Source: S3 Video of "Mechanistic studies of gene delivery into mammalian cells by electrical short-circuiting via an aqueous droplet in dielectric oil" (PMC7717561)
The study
The authors place a small water droplet containing mammalian cells in oil between two electrodes under a high DC voltage. Depending on field strength, the droplet either travels back and forth between the electrodes ("bouncing") or stretches and short-circuits them. They test how each mode acts on the cells.

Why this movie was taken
To watch the cells inside a droplet during bouncing. A 3.0 µl droplet of Opti-MEM with 30,000 HEK293 cells sits in silicone oil in one well of a 12-well plate, between pin electrodes 10 mm apart, at 3.5 kV DC. The view is around the anode, which lies to the left; a companion movie shows the cathode side. Single grey-scale panel, inverted microscope, 10x objective; no fluorescent marker is mentioned. Recorded at 30 frames per second, a few minutes after bouncing began. No clock or scale bar is visible in the first and last frames, and playback speed is not stated; many frames in the file are repeats.

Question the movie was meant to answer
Where are the cells within the droplet when it is near the anode, and how do they behave during bouncing?

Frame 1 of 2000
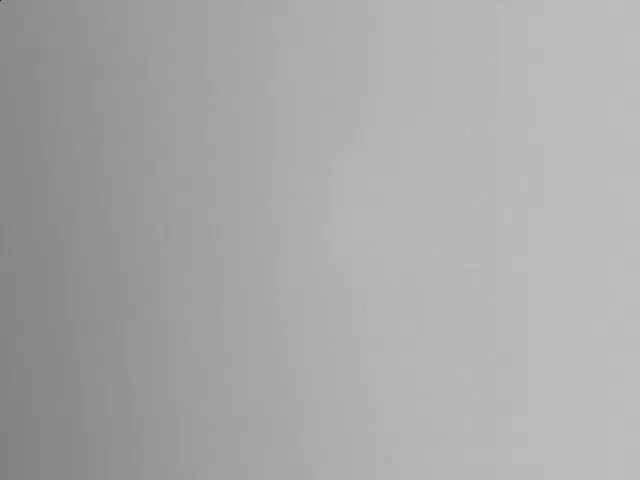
The system is a suspension of HEK293 cells, human embryonic kidney-derived cells, about 10,000 per microlitre, in a conductive Opti-MEM droplet surrounded by insulating silicone oil. A 3 µl droplet would be about 1.8 mm across if spherical, over a hundred cell diameters. In bouncing generally, a droplet touching an electrode takes on that electrode's charge, is repelled, and crosses to the opposite electrode, where its charge reverses. Because salty medium conducts, charge should gather at the water-oil surface and largely screen the interior between contacts. A cell's exposure to field and current therefore probably depends on where it sits, especially during charge transfer at contact. Cells slightly denser than medium tend to settle, while droplet motion can stir them, so their position near the anode is the open question. The movie can show cell position and movement, but without a fluorescent marker it cannot directly report membrane permeabilisation or gene uptake.

At this moment the anode-side view holds no recognisable cells or water-oil boundary, only smooth shading that darkens toward the anode side. The droplet is probably elsewhere on its circuit, leaving oil in view, although defocus could also hide it. The cells' condition cannot yet be judged.

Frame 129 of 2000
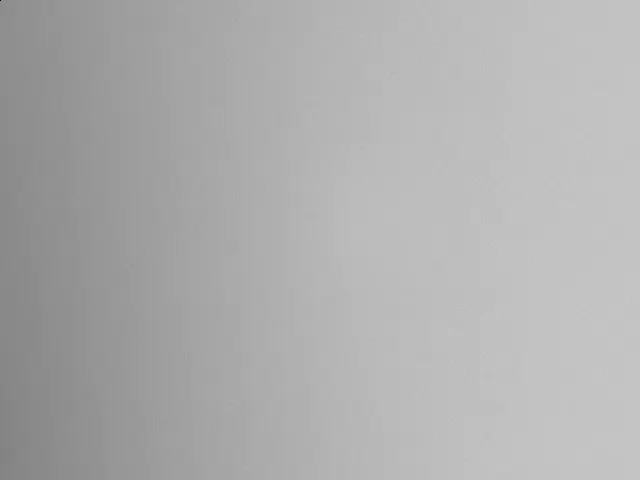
The droplet makes a visit to the anode side and leaves again, carrying its cells with it. This supports the earlier reading that the empty view was oil. The HEK293 cells are unevenly distributed: dense clumps lie on and inward from the anode-facing margin on one flank, while much of the neighbouring medium holds only a few blurred cells. HEK293 cells readily stick together in suspension, and settling or circulating flow could have gathered them further.

As the droplet withdraws, the clumps keep their arrangement and travel away from the anode with it, but more slowly than the droplet edge. The trailing boundary therefore closes on them, probably because internal flow or inertia holds cells back as the droplet reverses, although reshaping of the droplet could contribute. As the droplet leaves, small clusters remain just inside its trailing edge, so some cells probably sit close to the charged interface. No cell bursting is evident, but permeabilisation cannot be judged.

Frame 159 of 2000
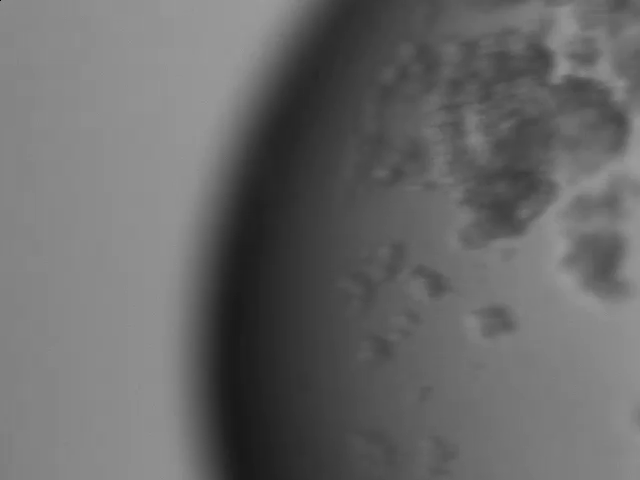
The droplet returns to the anode side after an absence, bringing its HEK293 cells still clumped and still concentrated on one flank. The view holds only oil until the droplet front enters abruptly, so the crossing is fast compared with the wait. The likeness to the previous visit suggests that the aggregates survive a round trip, with cell-cell adhesion resisting shear, although individual clumps cannot be matched across the gap.

The largest aggregates now sit well behind the anode-facing boundary, with smaller clusters ahead of them. As a droplet moves through viscous oil, drag on its surface generally sweeps nearby medium rearward while the interior returns forward, so this flow could hold settled cells back. Objects this small follow the medium almost at once, making the cell inertia suggested earlier less likely than internal flow. The dark refracting rim could hide cells at the interface itself. Contact with the anode is not visible, and no cell bursting is evident.

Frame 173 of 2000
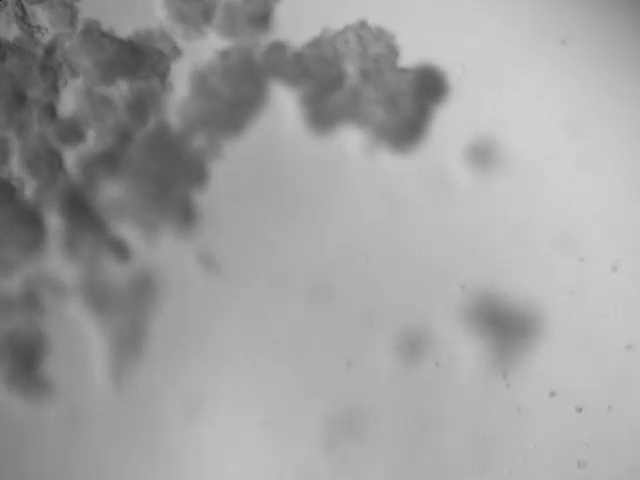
The droplet keeps advancing toward the anode, carrying its HEK293 aggregates almost as one body. Its front leaves view and the interior follows, with clumps and small clusters keeping nearly the same spacing among themselves. They do not quite keep up with the front, however: while it is still visible, the cells cover only about four fifths of the distance it covers, so the gap behind it widens. This supports the earlier idea that surface drag sweeps medium and settled cells rearward, although reshaping of the droplet could add to the gap.

Movement slows late in the interval, perhaps because the droplet is nearing the electrode, though contact is not visible. The rearmost large aggregate closes slightly on those ahead, hinting at forward flow as the droplet slows.

The aggregates form a connected mass along one flank, from behind the front to deep inside, while the medium behind and beside them is sparse. Most visible cells therefore probably lie away from the leading interface, and those inside clumps may be shielded by neighbours. The sharp specks could be single cells or debris, so they are not evidence of lysis.

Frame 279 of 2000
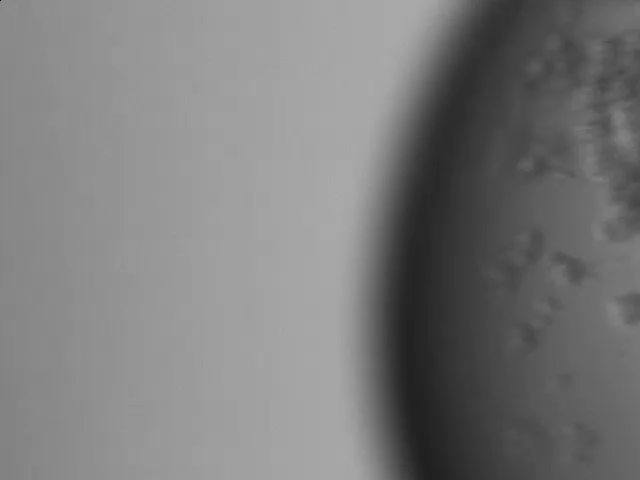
The droplet completes another bounce: it withdraws from the anode side, leaves only oil in view, then returns with its HEK293 aggregates still together. It withdraws at about half the pace at which it came in. The cells shift relative to the interface between the two passes. On departure the dense mass and a row of small clusters crowd just inside the trailing, anode-facing margin, which gains on them because they travel only about four fifths as fast as it does. On return a similar row sits deeper behind the leading edge, with the large aggregates farther back still.

In both directions, then, the cells lag the droplet's motion, and by a similar fraction although the speeds differ. This fits settled cells near the lower surface, where oil drag would drive medium rearward. Droplet reshaping could also alter the gap.

Survival of the clumps suggests that cell adhesion withstands this stirring. If the pattern holds, cells lie closest to the anode-facing interface late in departure and farthest from it on arrival; where they lie at contact, which is out of view, remains unknown.

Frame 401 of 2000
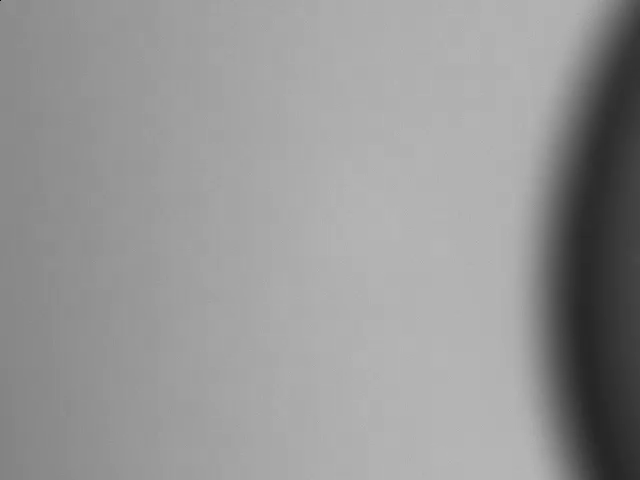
The droplet completes another anode visit and starts the next, and its HEK293 cells repeat the same shift. On arrival the small clusters trail well behind the leading interface. With the droplet deep on the anode side, the aggregates form a branching mass along one flank. On withdrawal the small clusters crowd close inside the trailing margin. This recurrence strengthens the idea that cells slip slowly against the droplet's motion, probably carried by interface-driven flow, and so lie nearest the anode-facing surface around departure.

The withdrawing clusters near the margin look sharper than some clumps farther in, so the cells occupy different depths. Settled cells may be riding up the curved lower surface, though refraction could contribute.

After an oil-only wait the droplet re-enters about as long after its last entry as that one followed the one before, suggesting similar charging at each contact. No cells show behind the new front yet, which fits their rearward lag, but the dark rim could hide some.

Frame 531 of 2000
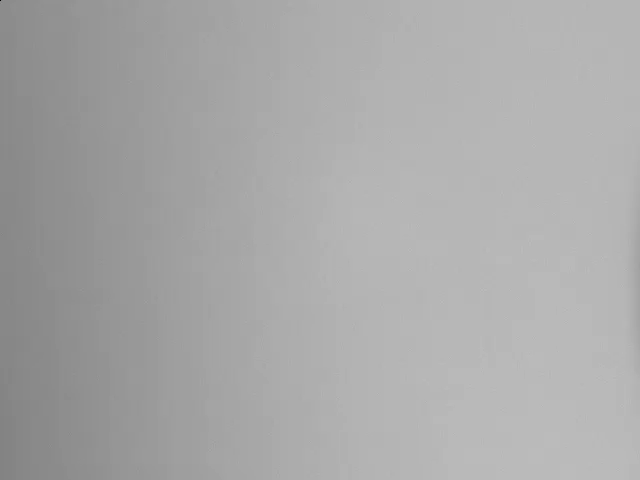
The droplet completes another anode visit, and its HEK293 cells again end it crowded toward the anode. With the droplet deep on that side, the aggregates form a branched mass along the usual flank, while the medium toward the cathode holds only a few stray clusters. As the droplet withdraws, a sharp row of small clusters sits just inside the trailing margin, with larger, blurrier aggregates behind it at another depth. The cohesive mass has survived another stay, with no lysis evident.

Two effects may be layered here. Flow driven by oil drag is the better guess for the to-and-fro slip, because the cells lag in both directions. It does not by itself explain why they stay in the anode-facing half. In the companion cathode-side movie the cells also lie in the anode-facing half, whichever way the droplet travels. Cells carry net negative surface charge, so electrophoresis toward the anode is a plausible cause of this lasting bias, although the screened interior should make it weak.

After a wait in oil, longer than the visit, the next front just appears, keeping nearly the same rhythm. Charge transfer and drag have probably not changed much, but the cells' new arrangement is not yet visible.

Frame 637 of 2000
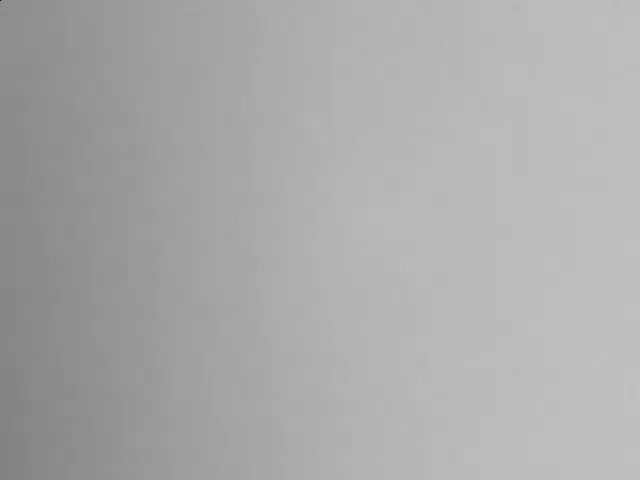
The droplet makes another anode visit and returns to the cathode side, its HEK293 cells still bound into one branched mass. As the droplet starts to withdraw, this mass moves toward the cathode almost as a unit, keeping its lobes and its long outer arm. That suggests cell-cell adhesion outlasts the shear of reversal. The few stray clusters on its cathode side move slightly less, so the aggregate closes on them a little. They probably ride at another depth where the medium moves differently, although droplet reshaping could contribute.

The anode-facing margin again carries a scattered band of small, sharp clusters just inside the rim during withdrawal, with the thicker aggregates behind. The cells nearest that surface are therefore mostly small groups, perhaps less shielded than those within the mass. No lysis is evident, and contact itself remains out of view.

Only oil is now visible, as expected: the previous rhythm would bring the droplet back slightly later.

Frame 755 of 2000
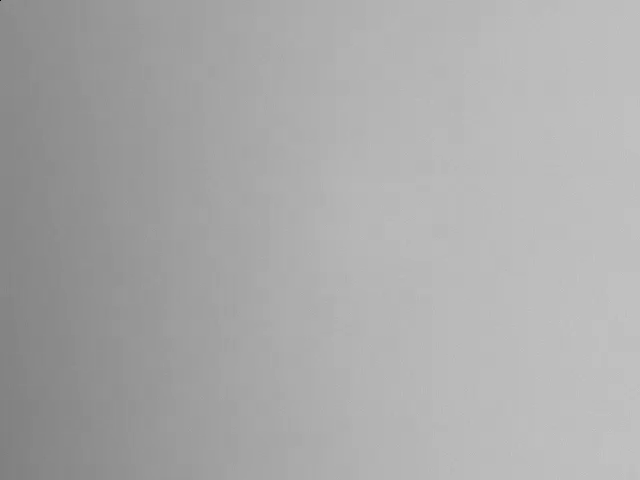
The droplet makes another full anode visit on its established rhythm, so charge pickup and drag have probably not drifted. Its HEK293 cells again lie toward the anode while it is deep on that side, leaving the cathode-side medium nearly empty apart from a few stray clumps.

As the droplet withdraws, several recognisable lobes and a round clump between them keep their spacing, so the aggregate travels almost as one body, held by cell-cell adhesion. The same flank stays loaded, suggesting that the droplet barely turns about its vertical axis between visits.

Cells toward the outer flank and anode-facing margin look sharp, while those nearer the middle blur. This gradient fits a layer of settled cells lining the curved lower surface and climbing toward the rim, although refraction could contribute. The outermost cells may then lie close to the charged interface. No lysis is evident, and only oil is now in view.

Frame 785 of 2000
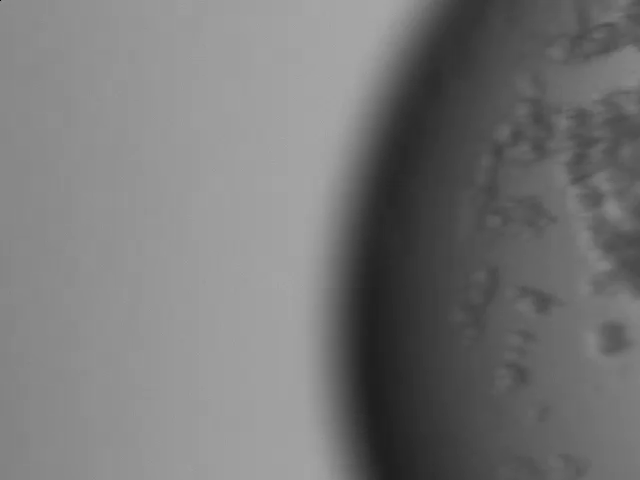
The droplet starts another anode visit about when its earlier rhythm predicts, so charge pickup at the electrodes and drag in the oil have probably changed little. After a wait in oil its front enters and quickly crosses about half the view, and the HEK293 cells arrive well behind it. Small clusters lead in a loose arc, with a much larger aggregate and a compact round clump behind them. This again fits cells displaced rearward during the crossing.

The arc roughly follows the curve of the leading interface. Settled cells may gather there at a similar height on the curved lower surface, where rearward flow limits how far forward they ride, although refraction at the rim could exaggerate the pattern. The coarse, lobed aggregate suggests that cell-cell adhesion has survived another round trip. The leading cells are mostly in small groups, so they are probably less shielded than those in the aggregate. Contact is not visible, so exposure during charge transfer remains unresolved.

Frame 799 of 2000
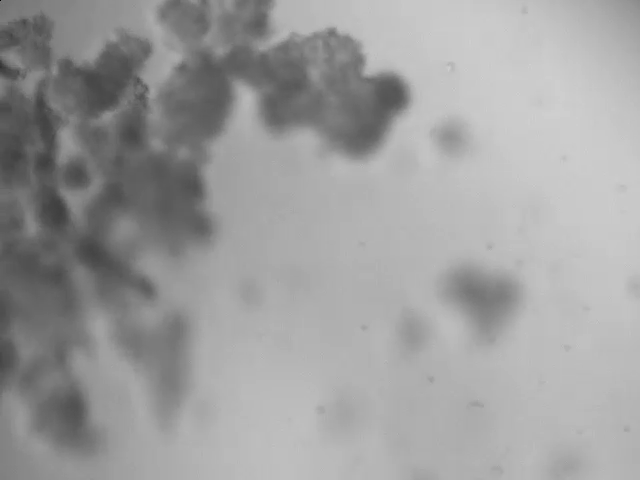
The droplet finishes its run toward the anode with its HEK293 cells still in one branched mass, first fast and then nearly stopping. While the front is in view, it gains steadily on the small clusters and round clump, which keep their own spacing and cover only about three quarters of the distance it covers. The cells therefore slip rearward together, probably through interface-driven flow, although stretching of the droplet toward the electrode could also widen that gap.

As travel slows, the pattern reverses: the blurred stray clusters on the cathode side move anodeward about twice as far as the main mass, and the long arm moves by an intermediate amount. Forward flow persisting in the droplet's interior, or flattening of the droplet near the electrode, could carry these cells toward the aggregate. The fine specks barely move, so they probably lie at another depth. Contact is out of view and no lysis is evident.

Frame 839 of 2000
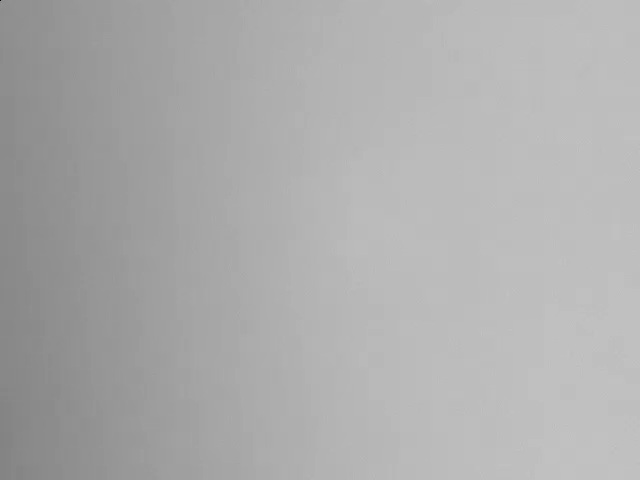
The droplet reverses at the anode and carries its HEK293 cells away, slowly at first and then faster, leaving only oil in view. The branched aggregate and the round clump within it keep their arrangement, so cell-cell adhesion again holds through the turn.

The different layers do not turn together. Early in withdrawal the fine specks travel roughly twice as far toward the cathode as the aggregate. They had barely moved while it was still approaching the anode, so they probably lie at a depth where the medium reverses sooner, perhaps within the droplet's circulation.

As the droplet speeds up, its anode-facing interface closes on the row of small clusters and on a round clump behind them. This shows rearward slip within a single departure, although rounding of a stretched tail could contribute. Some faint clusters even lie inside the dark refracting rim, so cells do sit close to the charged interface on departure. No lysis is evident.

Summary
HEK293 cells ride in a conductive droplet that carries charge between electrodes through insulating oil. Contact generally recharges and repels such a droplet, but here contact is out of view. I give times as frame numbers because playback speed is unstated and frames repeat; my notes stop at frame 839, but the pattern below continues to the end of the file.

The view holds oil at frame 1. The droplet enters near frames 33, 157, 277, 401, 531, 657 and 781 and is gone again about 55–60 frames later. In all, 16 visits complete and a 17th begins, at intervals of about 116–132 frames. This steady rhythm suggests little change in charging or drag. The droplet moves toward the anode about twice as fast as it moves away.

Most visible cells form a branched aggregate along one flank (frame 173), which stays recognisable on later visits. On arrival the cells trail the front, travelling about three quarters to four fifths as fast. Near the anode the droplet slows and reverses (785–799), then it withdraws and its trailing margin closes on small clusters, which again travel about four fifths as fast (799–839). Internal flow driven by oil drag probably causes this slip. No lysis is evident.

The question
The movie answers this largely. When the droplet is deep on the anode side, most visible cells lie toward the anode on one flank, while the cathode-side medium is sparse (frame 173). During arrival they sit well behind the leading interface (159, 785). During withdrawal small clusters crowd just inside the anode-facing margin, some within its dark rim (interval to 839). The companion cathode-side movie shows cells in the anode-facing half there too, on both approach and departure. The anode-facing bias therefore does not follow the travel direction, and slip moves cells to and fro around it. During bouncing the cells stay clumped and move largely with the droplet, with some layers moving differently. The contact interface is out of view, so cell position at charge transfer is unresolved. Depth and permeabilisation are also unresolved.

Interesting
1. The cells travel as cohesive aggregates that largely keep their shape through reversals. Buried cells may be shielded from field and plasmid, making delivery uneven. I am confident of the clumping and unsure of the effect. Compare dissociated and clumped cells, mapping a membrane-impermeant dye and reporter expression within clumps.

2. Cells keep to the anode-facing half near both electrodes. Earlier work on bouncing droplets proposed that negatively charged cells and DNA move toward the interface when it is positive and away when it is negative (PMC4674099), so electrophoresis is a plausible cause, but nothing here reports charge or field. The droplet's faster run toward the anode may mean it takes up unequal charge at the two electrodes, which is a guess. I am confident of the position, unsure of the cause. Reverse polarity on the same droplet, and track neutral and charged beads at several depths: stray clusters overtake the aggregate as the droplet slows (785–799) and fine specks withdraw about twice as far early on (799–839), so flow differs between layers.

3. The same flank stays loaded throughout. One small clump near the margin shifts by only about one degree per bounce around the droplet's vertical axis, so the droplet barely turns or mixes and may leave the same cells exposed. I am confident of the slow turning. Labelling a subset of cells and following them over many bounces, then scoring uptake by position, would test the exposure; tilting the well would test for gravity.

